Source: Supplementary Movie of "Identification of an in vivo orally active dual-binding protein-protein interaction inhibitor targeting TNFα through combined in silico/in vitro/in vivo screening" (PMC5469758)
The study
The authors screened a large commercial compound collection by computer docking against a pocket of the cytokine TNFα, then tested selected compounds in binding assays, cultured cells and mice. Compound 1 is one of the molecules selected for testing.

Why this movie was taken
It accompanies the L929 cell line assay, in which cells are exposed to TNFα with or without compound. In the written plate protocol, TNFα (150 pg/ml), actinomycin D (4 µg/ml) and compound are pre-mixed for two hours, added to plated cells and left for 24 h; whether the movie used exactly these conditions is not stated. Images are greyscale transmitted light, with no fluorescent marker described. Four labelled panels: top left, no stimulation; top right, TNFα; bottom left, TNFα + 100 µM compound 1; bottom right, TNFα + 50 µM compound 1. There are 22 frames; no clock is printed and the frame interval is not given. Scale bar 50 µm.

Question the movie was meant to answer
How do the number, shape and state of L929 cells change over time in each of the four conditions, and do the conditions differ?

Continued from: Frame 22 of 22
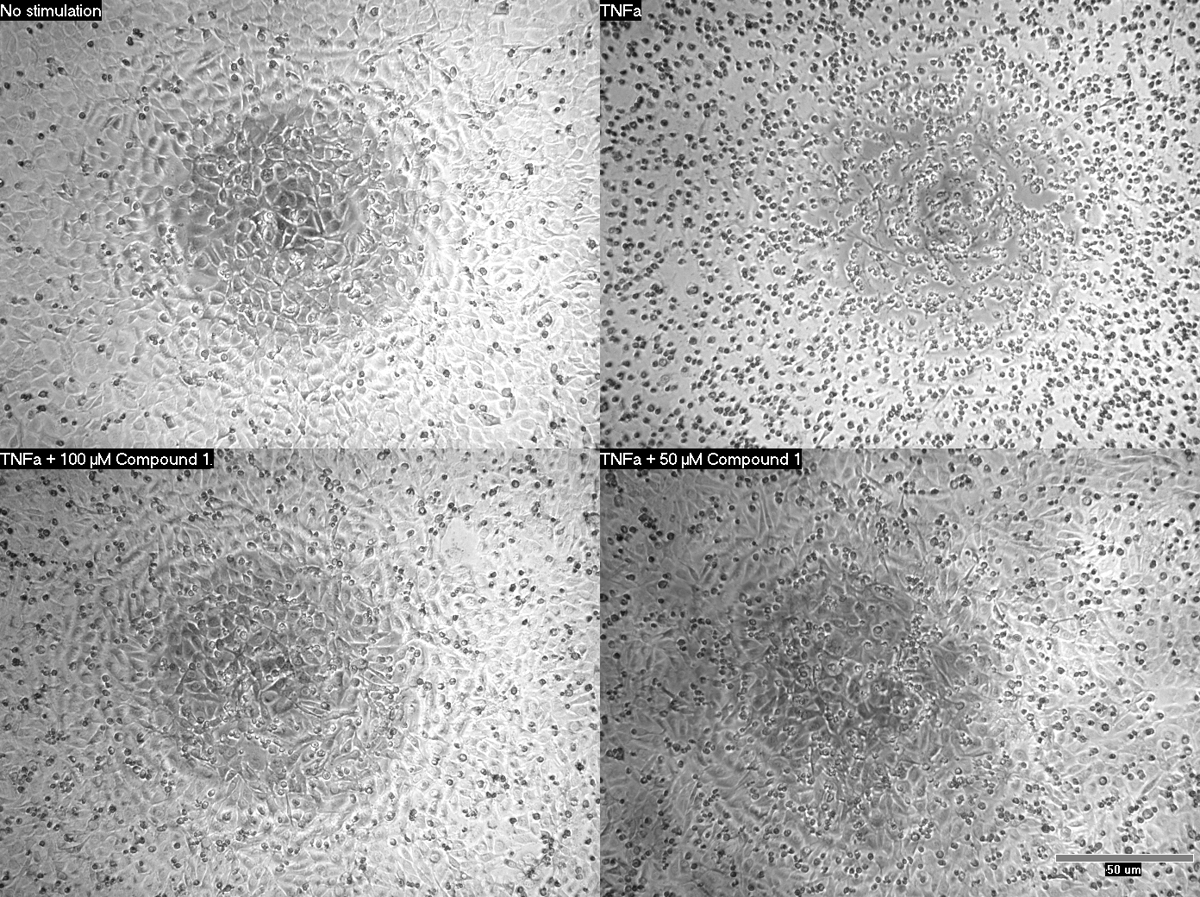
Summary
L929 fibroblasts live or die according to the balance between TNFR1's death arm (caspase-8 or RIPK1/RIPK3) and protective proteins such as c-FLIP; this is known from other work. Actinomycin D, if used here, would stop cells replacing those proteins. Times are frame numbers, as the interval is unknown. The scale bar would make these cells only a few micrometres across, so it is probably wrong and no sizes are given.

At frame 1 all four populations form similar, nearly confluent sheets. With TNFα alone, rounded, compact cells multiply by frame 7, outnumber flat cells over most of the sheet by frame 10 and dominate by frame 13. The count then levels off, and from about frame 17 almost the whole sheet is motionless. Death is scattered rather than spreading from one focus, which fits cells crossing individual thresholds.

With compound 1, both sheets stay spread and moving through that surge, and up to frame 13 hold about as many rounded cells as the unstimulated sheet, or fewer. They pull above it by frame 16 and rise steadily to frame 22, more at 50 than at 100 µM. Partial TNFα neutralisation would explain this. Unstimulated cells stay confluent, gaining some rounded cells.

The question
The conditions clearly differ in cell shape and apparent survival. Frame 7 separates TNFα alone from the rest, and frame 13 shows predominant rounding there while both compound-treated sheets match the unstimulated one. Frames 16 and 22 show protection to be incomplete and modestly better at 100 µM. At frame 22, dark, rounded cells stand at about 6 (TNFα), 2.2 (50 µM) and 1.7 (100 µM) times the unstimulated density.

The movie therefore answers the question partly: clearly for protection from TNFα-induced rounding, weakly for dose, since there is one field per condition. Rounding is not proof of death, though the loss of movement with TNFα alone supports it. The movie cannot show that compound 1 acts on TNFα itself, and lacks compound-alone and actinomycin-alone controls.

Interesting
1. Some cells at 50 µM look more slender at frame 4, before much rounding, but those at 100 µM do not. Local variation is the simplest reading; sublethal TNFα signalling remodelling the cytoskeleton is possible. Confidence is low. Measure cell elongation in several fields with compound or solvent alone, and stain actin.

2. With TNFα alone, compact bodies persist in place from frame 13 to 22 with little visible break-up, and most of the thin, flat cells also stop moving. This could mean delayed lysis and apoptosis-like shrinkage, or corpses left attached without clearance; necroptotic L929 cells have been described as swelling instead [PMC5085711]. Persistence and arrest are fairly certain, their cause is not. Combine time-lapse propidium iodide and a caspase-3 reporter with zVAD or necrostatin-1, noting that zVAD can hasten necroptosis in L929 cells [PMC5085711].

3. Central cells under TNFα round up and stop moving about two frames later than those around them, and thin, flat cells among them curve around the centre at frame 13. Local density or contact might raise protection. The lag is moderately certain, because it shows in movement as well as in shape; its cause is not, as the optics also differ there. Image even fields at several densities with a viability dye, then re-challenge any survivors.

